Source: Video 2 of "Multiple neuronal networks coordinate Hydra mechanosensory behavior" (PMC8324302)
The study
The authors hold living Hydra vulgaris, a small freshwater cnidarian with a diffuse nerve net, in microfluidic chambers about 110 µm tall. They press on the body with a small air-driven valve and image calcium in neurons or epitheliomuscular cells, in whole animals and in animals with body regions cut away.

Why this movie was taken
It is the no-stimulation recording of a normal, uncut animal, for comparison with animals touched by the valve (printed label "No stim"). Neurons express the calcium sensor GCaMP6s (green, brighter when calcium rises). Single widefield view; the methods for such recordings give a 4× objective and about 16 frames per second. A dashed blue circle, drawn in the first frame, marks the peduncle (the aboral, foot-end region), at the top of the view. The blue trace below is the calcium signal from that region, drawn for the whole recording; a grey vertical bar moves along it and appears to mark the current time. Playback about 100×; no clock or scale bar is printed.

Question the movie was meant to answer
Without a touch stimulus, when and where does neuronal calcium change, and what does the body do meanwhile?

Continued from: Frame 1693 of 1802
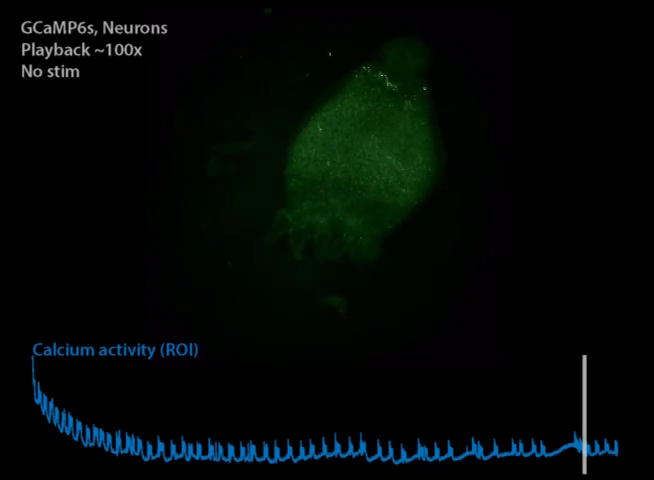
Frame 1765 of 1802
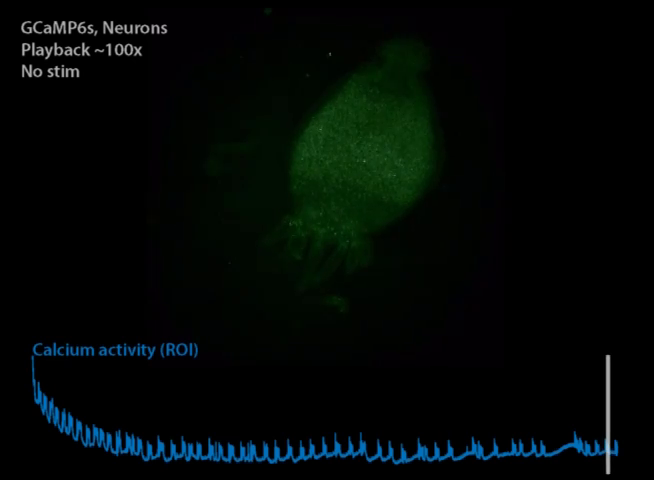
After its long rest, the untouched net fires faster than usual. The same peduncle CB arc flares three times about 24 movie frames apart, compared with a common 30 to 40 earlier, and goes dark between flares. The two newer flares are weaker than the first. Earlier long pauses were also each followed by a gap of only 16 to 24 frames, so a rest may leave the net more excitable or delay firing that is then made up.

The arc can light while the tentacles are still extended, and they are short by the end of each flare. They lengthen in the gaps, only partly after the first but clearly after the second. The column slims little, as expected if its slower muscle is caught by the next burst before it can relax.

Now the peduncle is dark and the tentacles are long, yet several neurons at their bases are brighter than 12 frames ago. Packing by contraction explains this poorly, so firing outside the CB group is likely. The flares consistently lag the time bar by about 11 movie frames, so the peak beside it probably marks a burst about to begin.

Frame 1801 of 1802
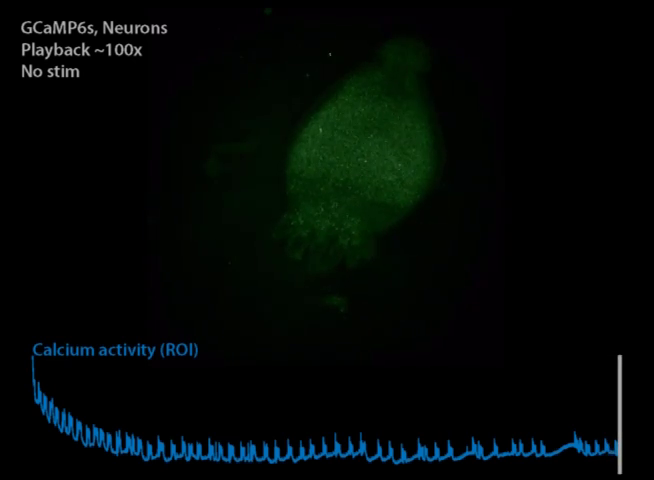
The untouched net keeps its faster pace to the end. The burst I expected arrives: the peduncle's CB arc flares strongly, about 24 to 32 movie frames after the last flare, with the tentacles shortened, and is almost dark eight frames later. A final, weaker flare follows about 28 frames on, four frames before the end. The arc is dark again now, but the tentacles are short and the column slightly broader, so muscle tension outlasts the calcium once more.

Neurons at the tentacle bases are dim as the strong flare begins and brightest four to eight frames later, as the arc fades and the tentacles are still short. That is the delay seen in many earlier bursts, so a late response of the oral net to the burst, sharpened by packing, is the likeliest reading. Some are also visible just before the final flare with the peduncle dark, so independent oral firing remains possible.

As a baseline, the net generates repeated bursts with variable gaps and strength. A single contraction after a touch would therefore mean little unless its timing beat this spontaneous rate.

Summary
This Hydra's nerve net drives repeated contractions without touch. A fixed arc of peduncle neurons, probably contraction-burst (CB) neurons, flares together and goes dark more than 50 times while the animal shortens, presumably through its longitudinal muscle. Times are in movie frames, each about 3 s if playback was 30 frames per second.

The elongated animal (frame 1) shortened within a few frames, partly re-extended by frame 17, and was a broad barrel from about frame 93. Between about frames 130 and 200 it expelled bright material from its gut through the mouth. Bursts came about 20 frames apart early and commonly 30 to 40 later, with occasional longer gaps. The trace's falling baseline flattened by about frame 400, as the body's overall brightness also stopped falling, probably because bleaching slowed.

The tentacles and head showed most of the cycle. Tentacles became stubs around flares and re-extended within about 20 frames, while the column widened by only a few per cent each time. Over the whole movie the column slowly slimmed and a knob of foot tissue emerged beyond the arc. After a rest of about 100 frames, bursting resumed at about frame 1677, then continued about 24 to 32 frames apart to the end.

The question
The movie answers this largely. Peduncle calcium rises repeatedly without touch, in the same neurons. The column is widest, and column and oral neurons are brightest, about four frames after the peduncle, most clearly at frames 309 to 313. The body is usually short by the end of each flare; in the gaps the tentacles lengthen and the column slims slightly. One full flare (frame 665) passed with the tentacles still extended. Oral neurons also brighten at times with the peduncle dark (frames 449–461 and 1065).

What starts first remains open: the peduncle often leads the peak of shortening, but after some rests the tentacles begin to withdraw while the arc is still dark (frames 1193 and 1353). Individual pulses are not resolved. The trace covers only the peduncle, and its bar runs ahead of the images by about 4 frames early and 11 late. Touch effects need the stimulated recordings.

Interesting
1. Neurons at the tentacle bases behave in two ways: they usually brighten just after the peduncle, but sometimes brighten while it is dark and the tentacles are extended. A late part of the burst and a separate oral network may both be present. Moderately sure, since packing and focus could contribute. Tracking single neurons with a second, calcium-insensitive label would separate firing from movement; comparing isolated heads would test independence.

2. Tentacles recover length well before the column, which slims mainly in long pauses. Column muscle may relax more slowly, or stay driven. Fairly sure of the difference, unsure of its cause. Muscle GCaMP imaged alongside length in both regions would test whether column calcium outlasts the burst.

3. Long gaps are followed by short ones: the four longest (56, 72, 56 and 108 frames between flare onsets) were followed by gaps of 16, 24, 20 and 12. The net may become more excitable with rest, or a slow signal may reset its pacemaker. Moderate confidence, from four cases in one animal. The trace's climb during the longest rest is tissue moving into the measured region, not evidence for such a signal. Longer recordings from many animals could relate pause length to later intervals.

